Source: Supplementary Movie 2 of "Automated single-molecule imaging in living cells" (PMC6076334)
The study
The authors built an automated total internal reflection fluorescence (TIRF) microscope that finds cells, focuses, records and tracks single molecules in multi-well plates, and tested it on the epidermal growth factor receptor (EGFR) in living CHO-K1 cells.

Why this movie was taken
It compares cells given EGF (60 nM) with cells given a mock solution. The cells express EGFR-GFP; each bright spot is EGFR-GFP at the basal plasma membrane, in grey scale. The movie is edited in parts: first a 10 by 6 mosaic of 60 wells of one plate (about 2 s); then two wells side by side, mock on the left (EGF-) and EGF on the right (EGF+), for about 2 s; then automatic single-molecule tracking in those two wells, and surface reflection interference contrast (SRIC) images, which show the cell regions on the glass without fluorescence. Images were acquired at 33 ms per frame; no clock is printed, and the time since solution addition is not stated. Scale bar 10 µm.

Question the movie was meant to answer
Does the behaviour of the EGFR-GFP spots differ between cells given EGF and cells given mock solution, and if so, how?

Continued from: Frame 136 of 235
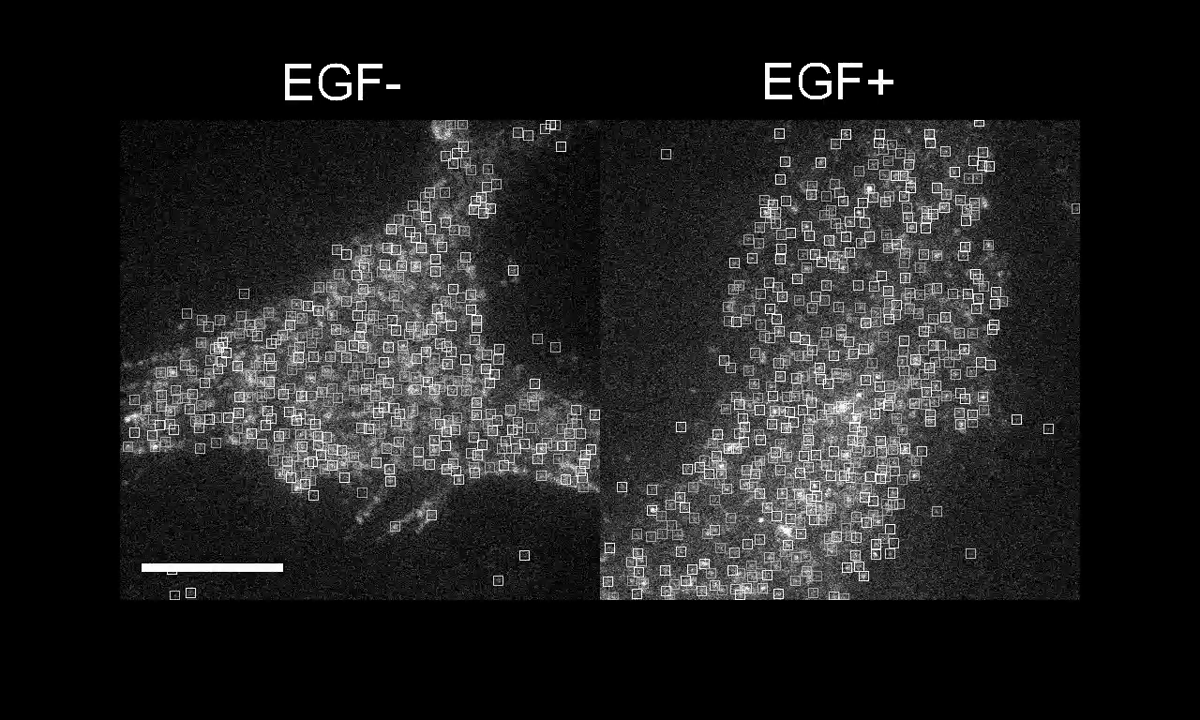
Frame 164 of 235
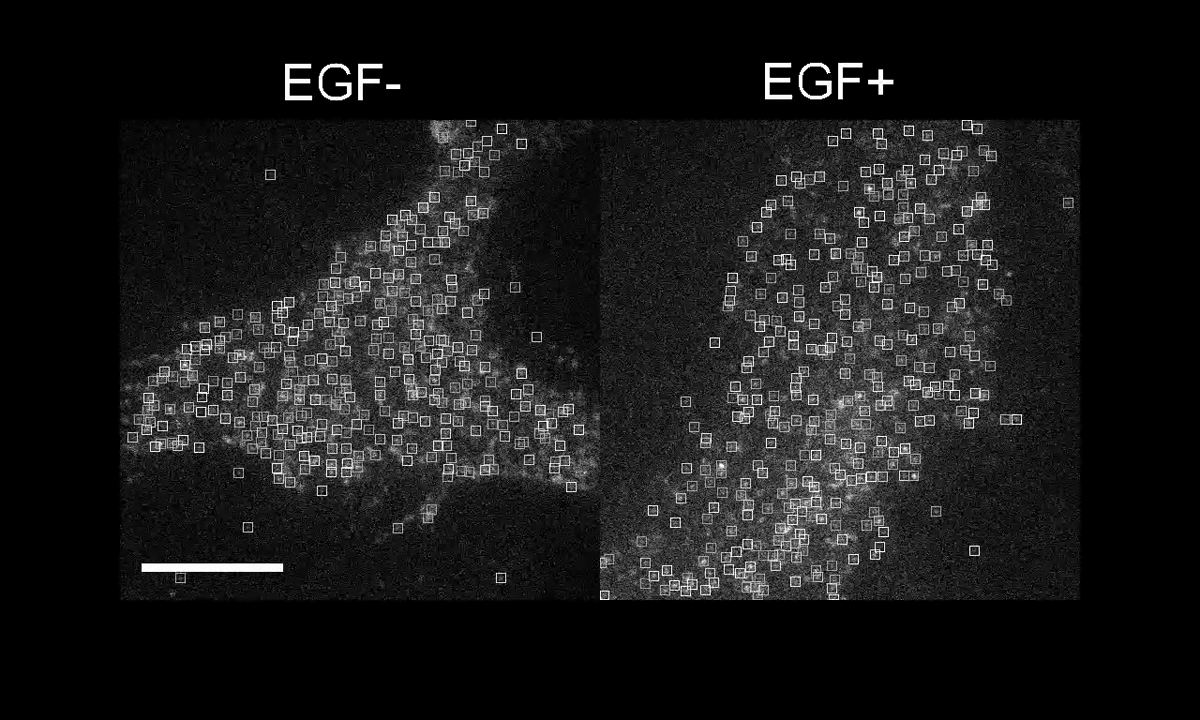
Both cells lose trackable receptors, mostly because their GFPs are bleaching. Signal and boxed spots decline gradually in mock and EGF alike over about 0.9 s while cell outlines hold, and similar loss without ligand argues against endocytosis.

The boxes show the same contrast in mobility as the bare recording. Over a few tenths of a second, boxed spots in the EGF-treated cell are found again within 0.2 µm well above chance, about twice as often as in the mock-treated cell. The upper punctum of the EGF-treated cell and its close neighbour stay boxed within about 0.1 µm, so both are probably anchored in clusters or pits. A few boxes beyond the bright cells also keep their places, which argues against stage drift. The bright patches in the hazy zone fade where they are, without visibly spreading.

In the mock-treated cell, most interior boxes rearrange, as diffusion, blinking and bleaching would all produce, yet receptors on a marginal process are boxed at nearly the same spots, so local persistence does not require EGF. Because this is a replay, it shows that the detector follows the contrast but adds no further cell.

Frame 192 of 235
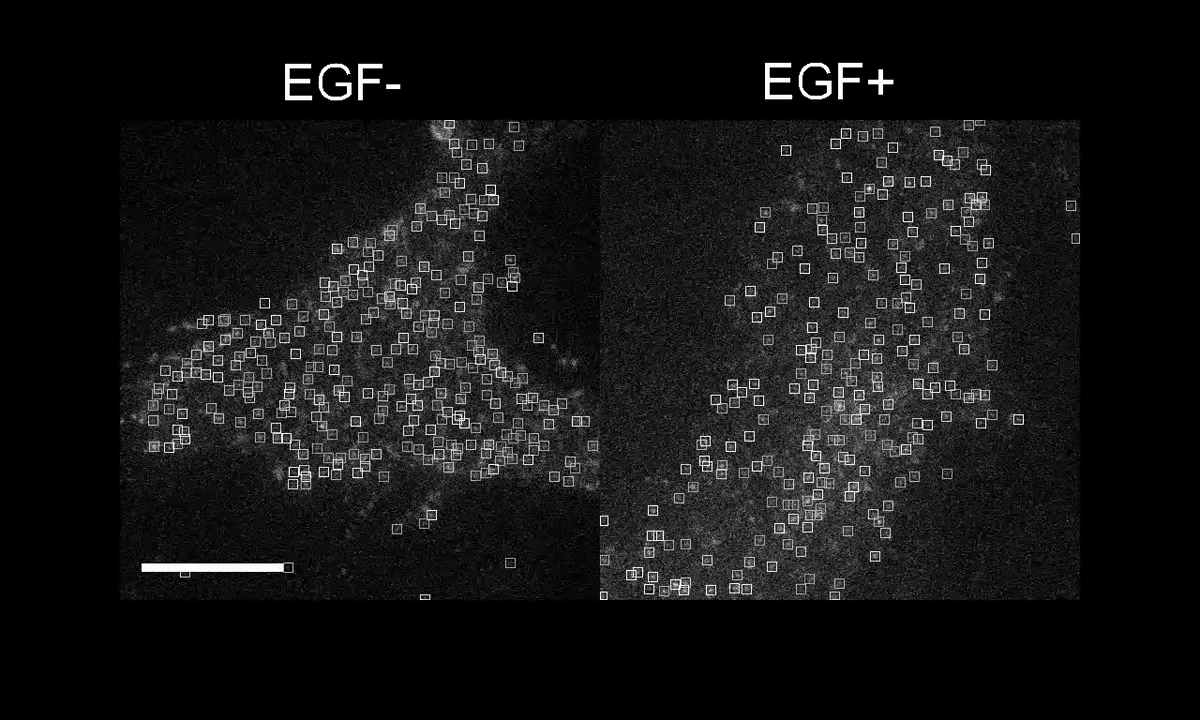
Bleaching continues to thin the visible receptor pool, but unevenly. The EGF-treated cell loses boxed spots gradually, most clearly toward its lower left, while the mock-treated cell dims yet still carries a dense field. EGF-driven uptake need not explain this: the mock-treated cell's crowded receptors probably become separable as neighbours go dark, which sustains detection, whereas the sparser cell has no such reserve. Different expression could contribute.

Among the receptors still visible, those in the EGF-treated cell more often keep their places: about a fifth of its boxes are matched within 0.2 µm across this 0.9 s, several times the chance level, while the mock-treated cell's boxes are matched only a little above chance. The upper punctum remains visible within about 0.1 µm of its place, so this assembly is still anchored, probably with several GFPs, and its dimmer neighbour is again boxed where it was.

Most of the mock-treated cell's interior boxes rearrange, but receptors on its lower process stay within a few tenths of a micrometre. Narrow processes can therefore restrict receptors without ligand, while in the EGF-treated cell the restriction reaches across the open basal membrane.

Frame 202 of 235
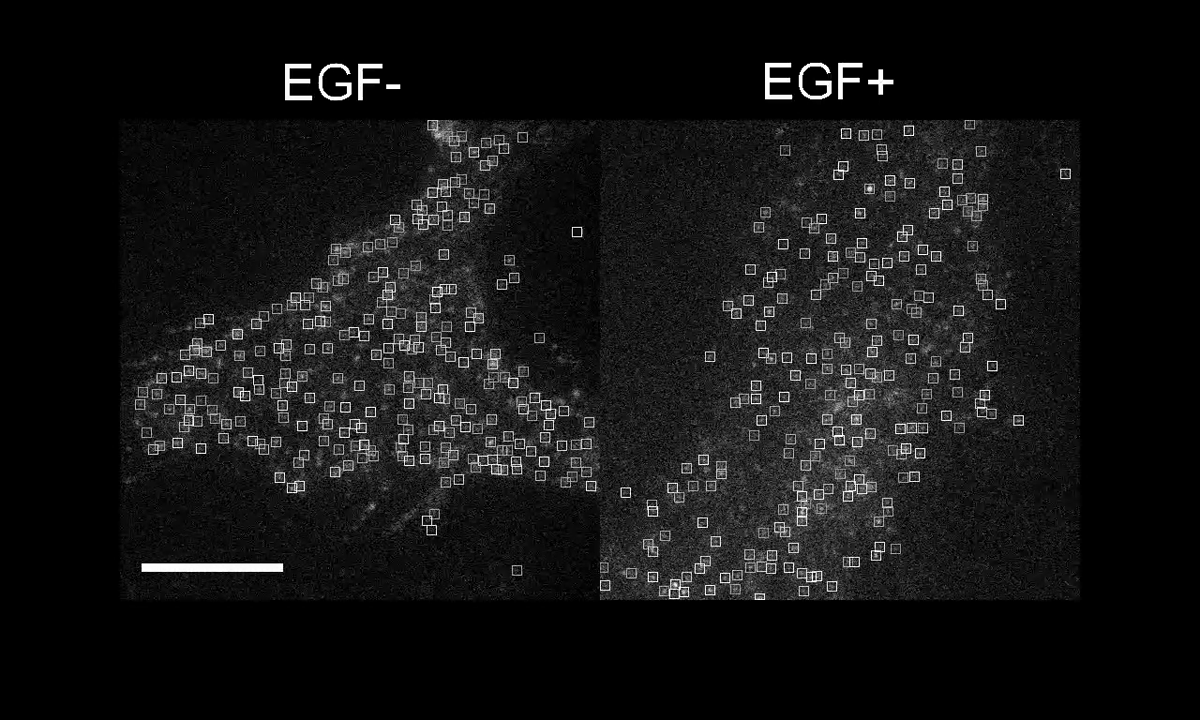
Over these roughly 0.3 s the receptors of the EGF-treated cell mostly stay where they were, while those of the mock-treated cell keep exchanging places. Boxed spots are matched within 0.2 µm about 30% of the time with EGF and about 14% without, against 5-8% expected by chance. A freely diffusing receptor should move about 0.35 µm here, half a box width, so the separation is modest but goes the same way as over longer intervals. Bleaching continues and both boxed fields thin, so the mock-treated cell's crowding only delays its loss of detectable receptors.

In the EGF-treated cell the upper punctum and its dimmer neighbour stay within about 0.1 µm, and bright spots at the lower edge also stay put, as anchored assemblies would.

In the mock-treated cell, a small group of receptors beside the upper arm keeps its arrangement, probably on a marginal process, although some of its boxes drop out and return. Lost boxes can therefore mean missed detection or blinking rather than departure. Some local confinement occurs in both cells, but widespread arrest is seen only with EGF.

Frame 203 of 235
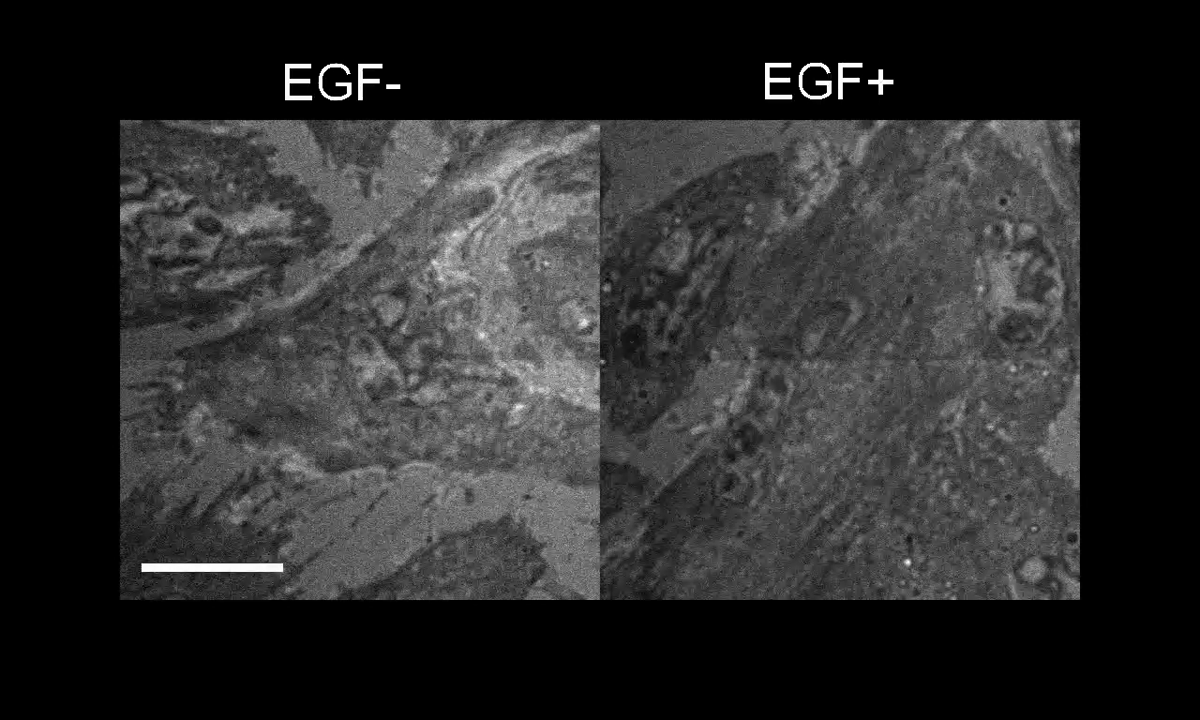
The cut to SRIC changes the question from where receptors are to how cells sit on the glass; it is not a response. Contrast here comes from interference: darker membrane generally lies closer to the glass, brighter membrane further away. Both EGFR-GFP cells have broad adherent undersides, and the mock-treated cell also has looped, brighter areas, probably lifted membrane or organelles just above it. Height could therefore affect local receptor brightness.

Both fields also contain neighbouring cells, such as the dark, textured ones at upper left, that showed almost no receptor signal. They probably express little or no EGFR-GFP, as expected with uneven expression. Some of the boxes beyond the bright cells lie over these neighbours, so they could be sparse receptors. Short dark streaks below the mock-treated cell, near its fluorescent processes, fit fibres attached to the glass, where receptors also persisted without EGF.

The EGF-treated cell's persistent punctum has no obvious SRIC counterpart, though a pit would be too small to exclude. SRIC says nothing about receptor mobility.

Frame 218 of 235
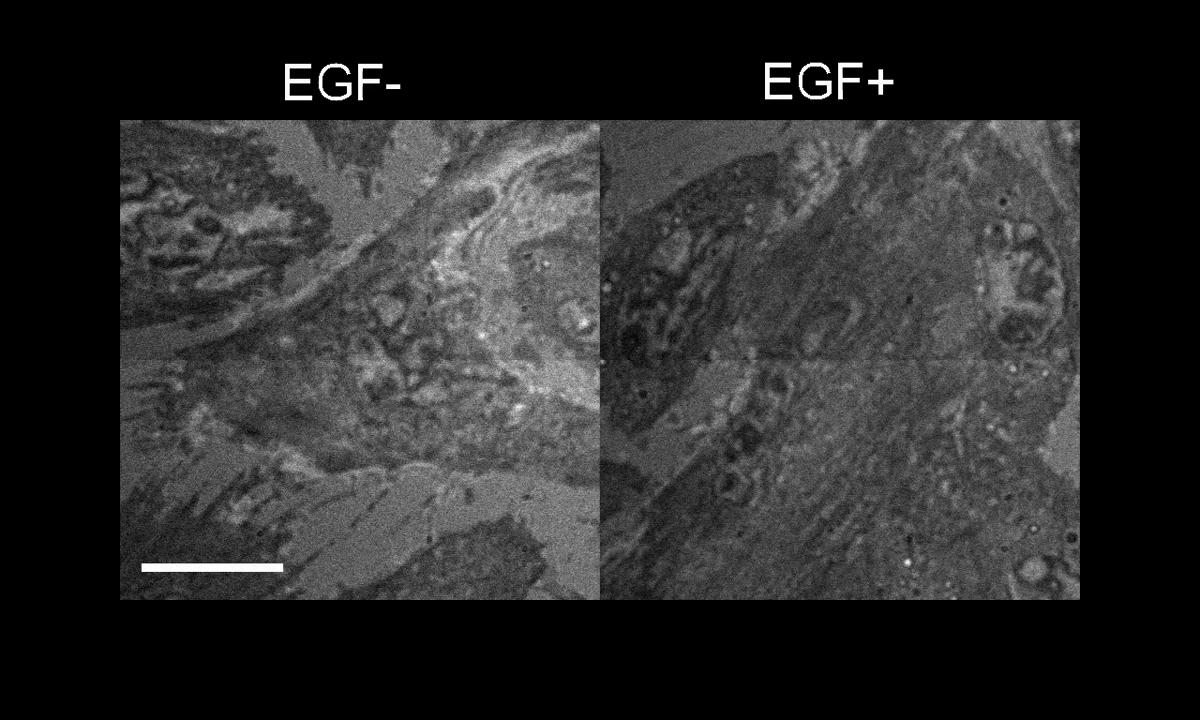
The undersides of both cells and of their weakly fluorescent neighbours look unchanged, but this says nothing about how still they are. The SRIC view appears to be a single snapshot held on screen: even its fine grain carries over from frame to frame, where a live recording would show new noise each time. Cell motion, ruffling, vesicle transport and dipping of the membrane cannot be judged from it, and the absence of EGF-induced ruffling here is no evidence against a response.

The snapshot still helps to interpret the receptors. It confirms that each bright cell has a continuous, spread underside, that weakly labelled neighbours surround both, and that thin fibre-like attachments lie beneath the mock-treated cell where its fluorescent processes were. The evidence that the cells themselves were steady comes instead from the fluorescence, where outlines and processes held while receptors moved in the mock-treated cell and stayed in place in the EGF-treated one. Those differences are therefore best read as movement within the membrane.

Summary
EGFR-GFP moves laterally in the basal membrane; from other work, EGF binding promotes active dimers, clustering and slower diffusion. At 33 ms per frame, the mosaic (frames 1-67, about 2.2 s) shows receptors as puncta at widely varying density in 60 wells. In alternate wells, like a chequerboard, puncta stay in place as they fade; in the wells between, the pattern keeps reshuffling. Signal falls similarly in both kinds while outlines hold, so GFP bleaching is likelier than endocytosis.

The two labelled wells (frames 68-135) replay the first two mosaic cells from about 0.3 s in. The mock-treated cell is one of the shifting kind and the EGF-treated cell one of the steady kind. Tracking (frames 136-202) replays the same recording with detected spots boxed; boxes thin with bleaching and recur in place more often with EGF. SRIC (from frame 203) appears to be a held still showing adherent undersides and weakly fluorescent neighbours. Time since EGF addition is unknown.

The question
Yes: receptors given EGF move much less. In frames 68-134, spots in the mock-treated cell spread at about 0.12 µm²/s, while those in the EGF-treated cell level off near 0.2 µm; over about 1 s some 50-60% of the brightest spots hold within 0.2 µm with EGF, against 15-17% without. Across the mosaic, persistence alone sorts 59 of 60 wells into the two alternating groups, so the effect is unlikely to be a peculiarity of one cell. The published slowing in CHO cells has the same direction (0.11 to 0.07 µm²/s in the mobile pool, PMC6650801), and EGF also increases the immobile fraction elsewhere (PMC4648588). Limits remain: only two wells are labelled, so the treatment of the others is inferred from the pattern; there is no baseline before EGF; and crowding, blinking and bleaching add turnover. Compact spots suggest clustering, but immobility also sharpens them, so dimerisation or clustering is not shown directly. Linked trajectories with spot intensities and the plate map would settle this.

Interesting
First, receptors in EGF-treated cells are held at scattered sites all over the basal membrane. The brightest, in the upper part of the labelled cell, stays within about 0.1 µm for 2.2 s and loses only about a third of its signal while the cell loses more than half, so it probably contains several receptors. The immobility is clear, the identity is not. Clathrin-coated pits, larger clusters and cytoskeletal traps are candidates; imaging labelled clathrin and counting bleaching steps, with and without EGF or a kinase inhibitor, would test them.

Second, receptors persist on the mock-treated cell's margins and processes, including a beaded row lasting about 0.8 s. Narrow geometry, membrane folds or tethering could confine them without ligand. Persistence is fairly clear, its cause is not. A membrane dye would test geometry, and actin disruption would test tethering.

Third, receptor density varies widely between wells and some neighbours carry almost none, yet persistence still follows the alternating layout. Ligand therefore seems to outweigh expression in setting mobility here, although expression could still set how many receptors dimerise beforehand, which is a guess. Measuring mobility and phosphorylation against receptor density, with and without EGF, would test it.

